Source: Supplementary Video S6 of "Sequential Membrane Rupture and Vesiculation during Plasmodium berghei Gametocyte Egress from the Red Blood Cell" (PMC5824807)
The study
The authors film how gametocytes (sexual-stage parasites) of the rodent malaria parasite P. berghei leave the mouse red blood cell after activation, which normally follows uptake by a mosquito. Two membranes surround the parasite: the parasitophorous vacuole membrane and, outside it, the red blood cell membrane.

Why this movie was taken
It is one of several high-speed recordings of single egress events, this one of a male gametocyte (Male 2 in the figures). An activated male can produce up to eight motile, flagellum-like gametes. Infected blood was diluted 1:100 to activate the parasites, and observation began about 2 min later. Imaging is label-free differential interference contrast (100x objective), greyscale, single panel, with no fluorescent marker. The strain used for this movie is not stated. No clock or scale bar is visible in the frames supplied; the frame interval is not known, and time zero of the movie is not the time of activation. Nothing in those frames labels the cells.

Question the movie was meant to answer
What happens to the host cell, the surrounding membranes and the parasite during male gametocyte egress, and in what order?

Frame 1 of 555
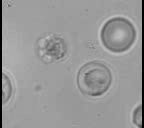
A *Plasmodium berghei* male gametocyte is still inside the remains of its red blood cell, most likely the granular cell that stands apart from its neighbours. A rough, dark-grained parasite lies off-centre within a faint round rim about as wide as the neighbouring red cells, and pale, vesicle-like bodies fill the space on one side. That width suggests the rim is the host membrane, and its paleness suggests that hemoglobin has already escaped, although a swollen vacuole membrane cannot be excluded from one frame. The pale bodies may be pieces of the parasitophorous vacuole membrane, which cannot be recognised without a label. The dark grains are probably hemozoin, the crystalline residue of digested hemoglobin.

In earlier work, cooling, higher pH and xanthurenic acid in the mosquito trigger cGMP and calcium signalling. The male then replicates its DNA three times and builds axonemes, while secreted proteins, including a perforin, help open the surrounding membranes, usually the vacuole first (PMC6766862, PMC5104695). This recording tests the order in which host cell, membranes and parasite change.

No flagellar gametes are visible yet. The central cell, with a dense band inside a clear round outline, could be another infected cell or simply a folded red cell; its neighbour with the central dimple looks uninfected.

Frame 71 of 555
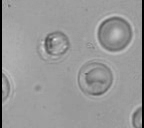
The male gametocyte is turning or shifting inside its host ghost, so its appearance alternates between rough and smooth. A rough, dark-grained mass at frames 1–32 becomes a sharp-edged, round cell by 48–56, looks rough again at 64, and is smooth once more at 71. The neighbouring cells barely change, so the parasite itself is probably moving through the focal plane, and this is not clear evidence of remodelling. Seen sharply, it is about three-quarters as wide as its ghost and lies against one side of it, with the dark grains, probably hemozoin, gathered on the side facing the free space.

The rim stays round, continuous and as wide as a whole neighbouring red cell, which favours the red cell membrane over a swollen vacuole. The space inside it is as pale as the medium, so hemoglobin had probably leaked out before recording began.

The pale bodies in that space have shrunk or shifted by 71. They may be vesicles of the vacuole membrane or of host contents; without a label their origin is a guess. No flagellar gametes are visible, so the host has lost its contents before any gamete release.

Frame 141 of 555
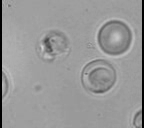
The male gametocyte is still confined within its host ghost, but its surface and contents are rearranging. Its smooth, sharp edge softened and became irregular, mainly between frames 94 and 106, while dark material on one side grew more compact. That material is probably hemozoin being displaced as the cell reorganises. Beating axonemes could stir the interior, but none is resolved, and rotation or a shift through the focal plane may account for much of the change, as it did earlier.

Bright bodies change position between parasite and ghost rim, ending as a larger patch beside the dark material. This suggests a fluid space there, with vesicles or membrane fragments that are free to move; whether they come from the vacuole membrane remains a guess.

The faint rim persists, still round and as wide as a neighbouring red cell, and no gamete has emerged. Loss of host contents has therefore not yet released the parasite.

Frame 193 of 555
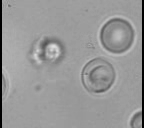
The host ghost gives way first, and a gamete then emerges through its collapsing edge. From about frame 143 the ghost bulges beside the bright bodies; by 155–157 its rim no longer stands clear around the far side of the parasite, and by 161–165 the bulge is ragged and debris lies beyond the old outline. This suggests that the host membrane opened there, although the breach itself is not resolved.

At frame 170 a short, thin process projects from that ragged edge. It is longer at 171–173, changes direction, and by 175–176 only separate streaks remain in focus farther out. A straight process that lengthens and swings so quickly is most likely a flagellar gamete starting exflagellation. It can be traced to the ghost remnant but not to the parasite. Faint filaments keep changing place on this side through 184 and later.

From about 178 the parasite gains a bold, round outline, and by 193 it has shifted and blurred around a bright centre, while neighbouring cells stay nearly in focus. It has therefore probably been tilted or lifted, as pulling flagella would do. The apparent shrinkage of its bright centre is likely defocus, not loss of volume. The remnant, now lobed and bright, stays stuck to one side.

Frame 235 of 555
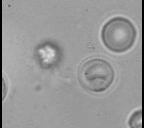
The male is exflagellating more convincingly now, probably with at least two gametes. A faint arc trails beside the body at frame 207, and at 214 a loop stands on its opposite side while another filament is still visible on the first. From 222 to 230 a filament curves out from the parasite's edge toward the central cell; at 224 and 230 it reaches that cell's border, while at 230 its near end meets the parasite. This fits gametes still attached to the body and whipping through a thin focal plane, powered by dynein-driven axonemes. An exact number cannot be given, and no detachment is seen.

The parasite body rocks and shifts without travelling far, as expected if the gametes are still attached and pulling on it. The collapsed host remnant stays stuck to it and moves with it through frame 228, so gametes can evidently beat before that debris is shed. Between 228 and 235 the separate remnant disappears and the body becomes a lobed bright cluster. Most likely the complex rolled, placing debris above or below the parasite; detachment or true reshaping remains possible.

The central red cell stays round and intact, and its altered look probably reflects tilt or focus.

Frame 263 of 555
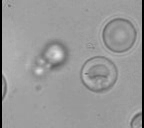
The male keeps turning and being tugged, and the host remnant is still attached. A small lobe reappears at the parasite's edge by frame 240, then swings around its flank through 249. By 263 it is a short cluster of bright bodies trailing from the parasite. This supports my earlier reading that the complex had rolled and hidden the debris, and argues against the debris having detached at 235.

Attached, beating gametes are the likely source of this motion. However, only vague smudges and a faint streak beside the debris are visible now, so the flagella are poorly resolved and none can be said to have broken free. The cluster's spread suggests membrane fragments or vesicles being drawn out as the parasite shifts away from them, but rotation could also reveal them side by side.

The body's lobed brightness gives way to a smoother, rounder centre. Focus also changed, as the neighbours' sharper rims show, so this need not be reshaping. The central red cell remains round and intact.

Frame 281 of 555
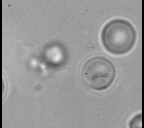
The male is still being turned, and the host remnant swings with it instead of breaking away. The largest bright body pivots around the parasite's flank, away from the central cell, yet keeps about the same distance from it. That is what a tethered fragment would do; a free one would be expected to drift off. The smaller bodies briefly overlap the parasite at frame 266, then spread beside it and by 278–281 form a short chain. They are probably vesicles or folded membrane held together by sticky ghost material, though no connecting strand is resolved.

Beating gametes remain the likely motor, but only faint smudges beyond the debris hint at flagella, so neither their number nor their release can be judged. The parasite barely travels, consistent with attached gametes pulling in different directions.

The neighbours' contrast changes strongly as focus shifts, so the parasite's mottled centre is not evidence of reshaping. The central red cell remains round and intact.

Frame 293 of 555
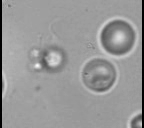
The male's gametes are now the best resolved so far. By frame 293 a long, S-curved filament stands in the medium about a quarter-turn around the parasite from the debris. Its near end approaches the parasite's blurred edge, so it is probably still attached, though the junction is unresolved. A shorter thin line beside the debris may be a second gamete or another stretch of the same one. Between frames 285 and 291 only wisps and small spots appeared on that side, as expected of a flagellum sweeping through a thin focal plane.

At 284–290 faint line segments also lie about two parasite widths away, on the side opposite the S-shaped filament, with nothing visible joining them to the parasite. They could be a gamete that has already left, or the far part of one still attached.

The host remnant keeps pivoting around the parasite, and its two main bodies hold roughly their distance from it. This strengthens the case for a tether. The smaller group alternates between a compact spot and a loose cluster, which suggests tumbling fragments or focus change rather than steady breakdown. Beating therefore continues without shedding the debris.

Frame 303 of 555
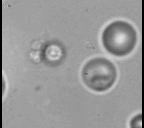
The male's gametes keep beating in much the same region, which suggests that at least one is still anchored near the junction between parasite and host remnant. The S-shaped filament breaks into wisps by frame 295, reappears as a curved streak at 298, and by 300 runs from beside the remnant to a distant arc. At 301 two nearly parallel lines leave that area and lead toward a loop. They could be two gametes or one folded back on itself. By 303 these filaments have almost vanished, most likely because they swept out of focus.

On the opposite side, about two parasite widths away, faint line segments keep changing shape between 294 and 302. Because they persist there while filaments beat near the remnant, they are probably a different gamete, perhaps already free, though its departure was not seen.

The parasite rocks and shifts slightly toward the filament side, and the remnant moves with it, probably under flagellar drag. The remnant has largely stopped pivoting, but its tether holds. Its bodies flicker between compact and diffuse, so they are not clearly breaking down. The parasite's ringed centre is probably a defocus pattern, not a change inside the cell.

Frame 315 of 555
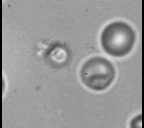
The male's gametes keep beating from the same place, and one is now traced well enough to suggest where it is anchored. At frames 305 and 309 a filament rises from the junction between parasite and remnant, arches through the medium and bends back toward the parasite. Between these frames it fades, as expected of a flagellum whose waves carry it through a thin focal plane. By 313 a dark knob marks the parasite's edge about a third of the way round from the remnant, with a faint arc leaving it. It could be a second gamete base or the same filament seen end-on as it crosses the edge; it does not persist clearly.

Faint curved wisps also come and go about two parasite widths away, on the side facing away from the loop, where similar segments were seen before. They are probably another gamete, either freed or the far part of an attached one; no release is seen.

The parasite moves slightly toward the central cell and drags the remnant, which also pivots a little around its flank. The tether therefore still holds under flagellar pulling, while the central red cell stays intact.

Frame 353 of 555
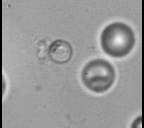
The male has quietened, and its body is probably settling back into the focal plane now that flagellar tugging has eased. Between frames 321 and 353 the blurred bright centre gives way gradually to a sharp, round, thin-edged cell. The neighbours change less, so a focus drift alone seems unlikely. It is almost as wide as it was inside the ghost, which supports the earlier view that the shrunken centre was defocus. Dark grains, probably hemozoin, lie clustered on the side facing the remnant; they would stay in the residual body, since gametes carry essentially a nucleus and an axoneme.

No filament can be traced to the parasite now. Two to three parasite widths away, however, a whole filament is bending in the medium: a bright point with a curved tail at 316–320 and 329–332, and open loops at 322–324 and 334–336, before it drifts farther off by 353. Nothing joins it to the parasite, so it is probably a freed gamete beating slowly, although separation was not seen.

The remnant stays beside the parasite without pivoting much, and its bodies now look like faintly outlined vesicles or folded membrane. Whatever the gametes have done, this host debris has not been shed.

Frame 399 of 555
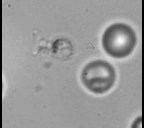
The male's body shifts out of its plane again after its quiet spell, so some gametes are probably still attached and pulling. Its outline stays sharp through about frame 376, blurs at 380, and by 384 is haloed and about an eighth narrower, while the neighbouring cells keep their focus and size. So sudden a change is more likely lifting or tilting than loss of volume. The dark grains, probably hemozoin, gather into a denser clump facing the remnant; rolling or internal regrouping could do this. A faint streak off the opposite flank at 399 could be a flagellum.

The filament free of the parasite has moved on. It is a curved line at 361, nearly three parasite widths away, then a compact dark spot farther along, and by 394–399 a short line lies at the far edge of the central cell. This suggests one freed gamete swimming past that cell, though it was not followed continuously.

At the remnant's outer border, two small bright spots separate from about 388, and by 399 a faint line joins them. They may be stretches of a flagellum, or vesicles on an unfolding membrane. A blurred dark body stands apart nearby, perhaps a shed fragment. The rest stays beside the parasite, so shedding is at most partial.

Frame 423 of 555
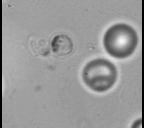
At least one gamete is probably still attached to or entangled with the male's host remnant, and is swinging it. Between frames 403 and 411 the line joining the two bright spots at the remnant's outer border extends into a thin, hooked filament at least as long as the parasite is wide. It then fades, and by 423 only a short curved line bounds the remnant. Such rapid straightening and bending fits a beating flagellum better than passive membrane, so those spots were probably parts of this filament; a stretched membrane strand remains possible.

The parasite's outline sharpens by 419–423 while its neighbours hold focus, so it has probably tilted back into the plane. Its dark grains, probably hemozoin, stay on the remnant side. The remnant's bodies rearrange into a faint ring and a darker clump, still beside the parasite.

At the far edge of the central cell, more than three parasite widths from the male, another filament points outward as a nearly straight line with a bright tip at 408–410 and swings to a new angle at 413–416. With a red cell lying between them and no link visible, it is very probably a freed gamete, and it may be touching that cell, although no detachment was seen.

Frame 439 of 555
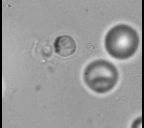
The male's main body is holding steady in the focal plane, which suggests that less flagellar force now reaches it. It stays sharp and round throughout and moves only slightly toward the central cell, a little more than the shared drift of its neighbours, with the remnant following, so the tether holds.

From about frame 428, fine lines cross the parasite's interior and change angle by 439. They may be axonemes that have not left the cell, which would mean that not every gamete emerged; surface folds or a flagellum lying across the cell are equally possible. The dark grains, probably hemozoin, stay on the remnant side.

The remnant gathers into one bright vesicle-like body with a dark border. The curved line outside it persists, shifting inward and becoming slightly wavy by 439. It could be a slow or trapped gamete, but this gradual change also suits a membrane edge, weakening my flagellum reading at 423.

Beyond the central cell, the other filament curves into a U at 424–427 with one end at that cell's border, then breaks into short lines and spots there through 434. It lies about two and a half red-cell diameters from the male, so it is very probably a freed gamete, perhaps lingering against that cell's surface.

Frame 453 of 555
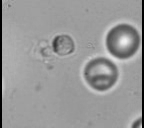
The male's body stays calm while its host remnant keeps refolding, so whatever force remains acts mainly on the loose membrane. The single dark-bordered body opens into a C-shape, and from about frame 446 a second pale, rounded body appears beside it. The outer curved line tilts over them and fades. These gradual, linked changes favour a flexible membrane edge over a beating flagellum, although a slow, trapped gamete could still be moving it. The parasite drifts slightly closer to the remnant, which has not been shed.

Inside the parasite, the fine lines give way to a grainier texture with a small speck. A slight roll could explain this, so the evidence for unemerged axonemes is weaker.

Faint wavy lines appear beyond the central cell at 444–446, with a small bright spot there at 448, again suggesting a free gamete. By 453 tiny beads lie at that cell's opposite edge, perhaps a gamete brushing it. Male gametes are known to stick to red cells, but attachment is not shown here.

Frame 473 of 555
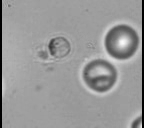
At least one gamete is probably still attached or caught where the male meets its host remnant, so beating there has not ended. A thin line emerges at that junction by frame 466, runs obliquely outward at 470, and by 473 lies as a bright, nearly straight streak along the remnant's border. This swing revives the case for a flagellum that I weakened at 453, although a taut membrane fold could look similar.

Meanwhile, the parasite shifts toward the remnant, mostly after 466 and further than its neighbours drift, as a pulling gamete would cause. Its edge thins and its internal grains sharpen, probably through tilt or a small focus change. The dark grains, likely hemozoin, remain on the remnant side.

The remnant's C-shaped and pale bodies merge into one blurred dark body by 463, suggesting folding or rolling out of focus. It moves along with the parasite, still unshed. A bright spot flickers at the central red cell's edge, compatible with a lingering gamete, but that cell stays intact.

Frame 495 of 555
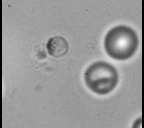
At least one gamete is still beating beside the host remnant, and the streak seen at 473 now behaves more like a flagellum than a taut fold. It breaks up by frame 477, leaves a bright spot at the remnant's outer end at 480, and by 484 a faint beaded line curves outward into the medium. By 495 only a short, wavy double line remains nearer the remnant. The spot may be a stretch of filament turned end-on. No line can be traced to the parasite, so the gamete may be attached or merely entangled.

The parasite shifts away from this filament until about 484, then back, more than its neighbours drift, which suggests mild tugging. In the remnant, a small ring-like vesicle reappears beside the dark body; neither is shed.

Another bright spot moves intermittently along the central red cell's edge toward the gap with its neighbour, as the central cell, still intact, shifts slightly away. A passing free gamete could explain both, but so could a loose vesicle and drift.

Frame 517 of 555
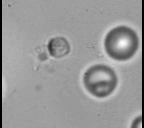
At least one gamete is still working at the edge of the host remnant, but it now sweeps only a short distance, as a flagellum caught in sticky membrane might. The wavy line there shortens to a hooked streak by frame 502, tilts obliquely at 506, becomes a bright spot at 510–513 and is a short line again at 517. It stays in nearly the same place throughout, which argues against a freely swimming gamete, although a twisting membrane tip could look similar.

The parasite, the ring-like vesicle and the dark body, which has become more compact, shift slightly together toward the central cell, so the tether still holds. Curved lines inside the parasite are clearest around 506–510. Surface folds or retained axonemes remain possible.

A dark dash lies near the gap between the central cell and its neighbour at 499–502, and a bright spot appears there at 517 as the central red cell, still intact, drifts farther from that neighbour. A free gamete passing through and nudging it is plausible, but no continuous path is visible.

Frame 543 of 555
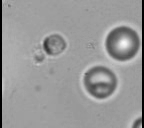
At least one gamete is probably still beating while anchored or caught in the host remnant. The line at the remnant's edge reaches outward as a faint hooked curve at frames 521–526, then by 530 is folded back against the dark body. After that only bright spots shift around this body, probably short stretches of a bent flagellum, though crumpled membrane could look similar.

As the line folds back, the parasite moves toward the remnant, then sideways, away from the central cell and well beyond its neighbours' drift. The remnant largely follows, so flagellar pulling on a still-tethered complex is likely. Its ring-like vesicle loses definition and a pale patch lies beside the dark body by 543, suggesting refolding or tumbling, not shedding. The dark grains, probably hemozoin, stay on the remnant side.

The bright spot at the neighbouring red cell's edge is gone by 526, and small specks flicker nearby later. A free gamete could explain this, but no path is visible. The central red cell remains intact.

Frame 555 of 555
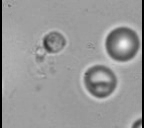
At least one gamete is probably still beating from the host remnant as the recording ends, so even now the male has not fully parted from its host debris. The bright spot at the remnant's outer edge moves away from it through frames 545–547, lingers, and by 555 is a short streak nearly one parasite width out. A faint arc links it back toward the remnant, which fits an unfolding flagellar loop better than crumpled membrane, although a drawn-out strand remains possible.

The parasite shifts away from this loop more than its neighbours drift. A pale, vesicle-like body brightens between it and the dark body, probably through refolding or tumbling. A small dark point at the parasite's opposite edge could be a flagellar base or tilt.

Overall, host contents were probably lost before recording, the ghost collapsed at about 143–165, the first filament left its edge at about 170, and beating continued with debris attached. At least one gamete very probably became free, judging by a filament far from the male at 316–434, but its detachment was never seen, and vacuole-membrane rupture was never resolved. The central red cell stays intact.

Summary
In other work, an activated male replicates its DNA and assembles axonemes, while secreted proteins open the two surrounding membranes so that flagellar gametes can leave (PMC6766862, PMC5104695). The frame interval is unknown, so times here are frame numbers. At frame 1 the male lies with pale, vesicle-like bodies inside a faint rim as wide as a neighbouring red cell, probably a host ghost that had already lost its hemoglobin. Through 141 the parasite turns within it and the bodies shift. From about 143 the ghost bulges on one side, and by 161–165 it is ragged and collapsing onto the parasite. At 170 a filament projects from that ragged edge and lengthens. Filaments reach from the parasite at 222–230 and are clearest at 293–315; the body tilts and rocks, probably because dynein-driven flagella pull on it. It settles by 353, then shifts out of plane at about 380. A separate filament, resolved at 316–346, later lies beyond the central cell (about 394–434), while another keeps moving at the remnant until 555. The central cell stays intact and may be only a folded red cell.

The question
The movie answers this partly. The visible order is: a pale ghost with bodies inside (1–141), bulging and collapse of the ghost (about 143–165), a first filament leaving its edge (170), flagellar tugging (to about 315), then a filament apart from the male (clear from 316), with the remnant still attached at 555. So the host membrane had most likely opened before the first gamete emerged. Loss of host contents was inferred, not filmed, and probably predates the recording. The vacuole membrane was never resolved; the pale bodies could be its fragments, which would place its rupture first, but that is a guess. At least two gametes are likely and at least one was very probably free, but the total number and the moment of detachment remain unknown.

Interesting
First, pale bodies lie beside the parasite from frame 1, before any filament, and a female in the same study (Video S1) also forms such bodies without making flagella. Membrane vesiculation therefore probably does not need beating. I am fairly sure of the timing and unsure of their identity. Labelling the vacuole membrane and the red cell surface in different colours would identify them.

Second, the remnant pivots with the parasite through 263–303 and is still beside it at 555, with a filament working at its edge. It could be an adhesive tether that traps some gametes while others leave. The female's debris also stays attached, so sticking itself does not require flagella. I am fairly sure it stays attached, less sure that it traps gametes. Axoneme labelling would test this.

Third, the separate filament stays at the central cell's far edge from about 394 to 434, with one end at its border. This may be a gamete sticking to a red cell, as male gametes are known to do, but a chance pause would look the same. Confidence is low. Following freed gametes over a wider field, in focus, would show how often and for how long they stop at red cells.

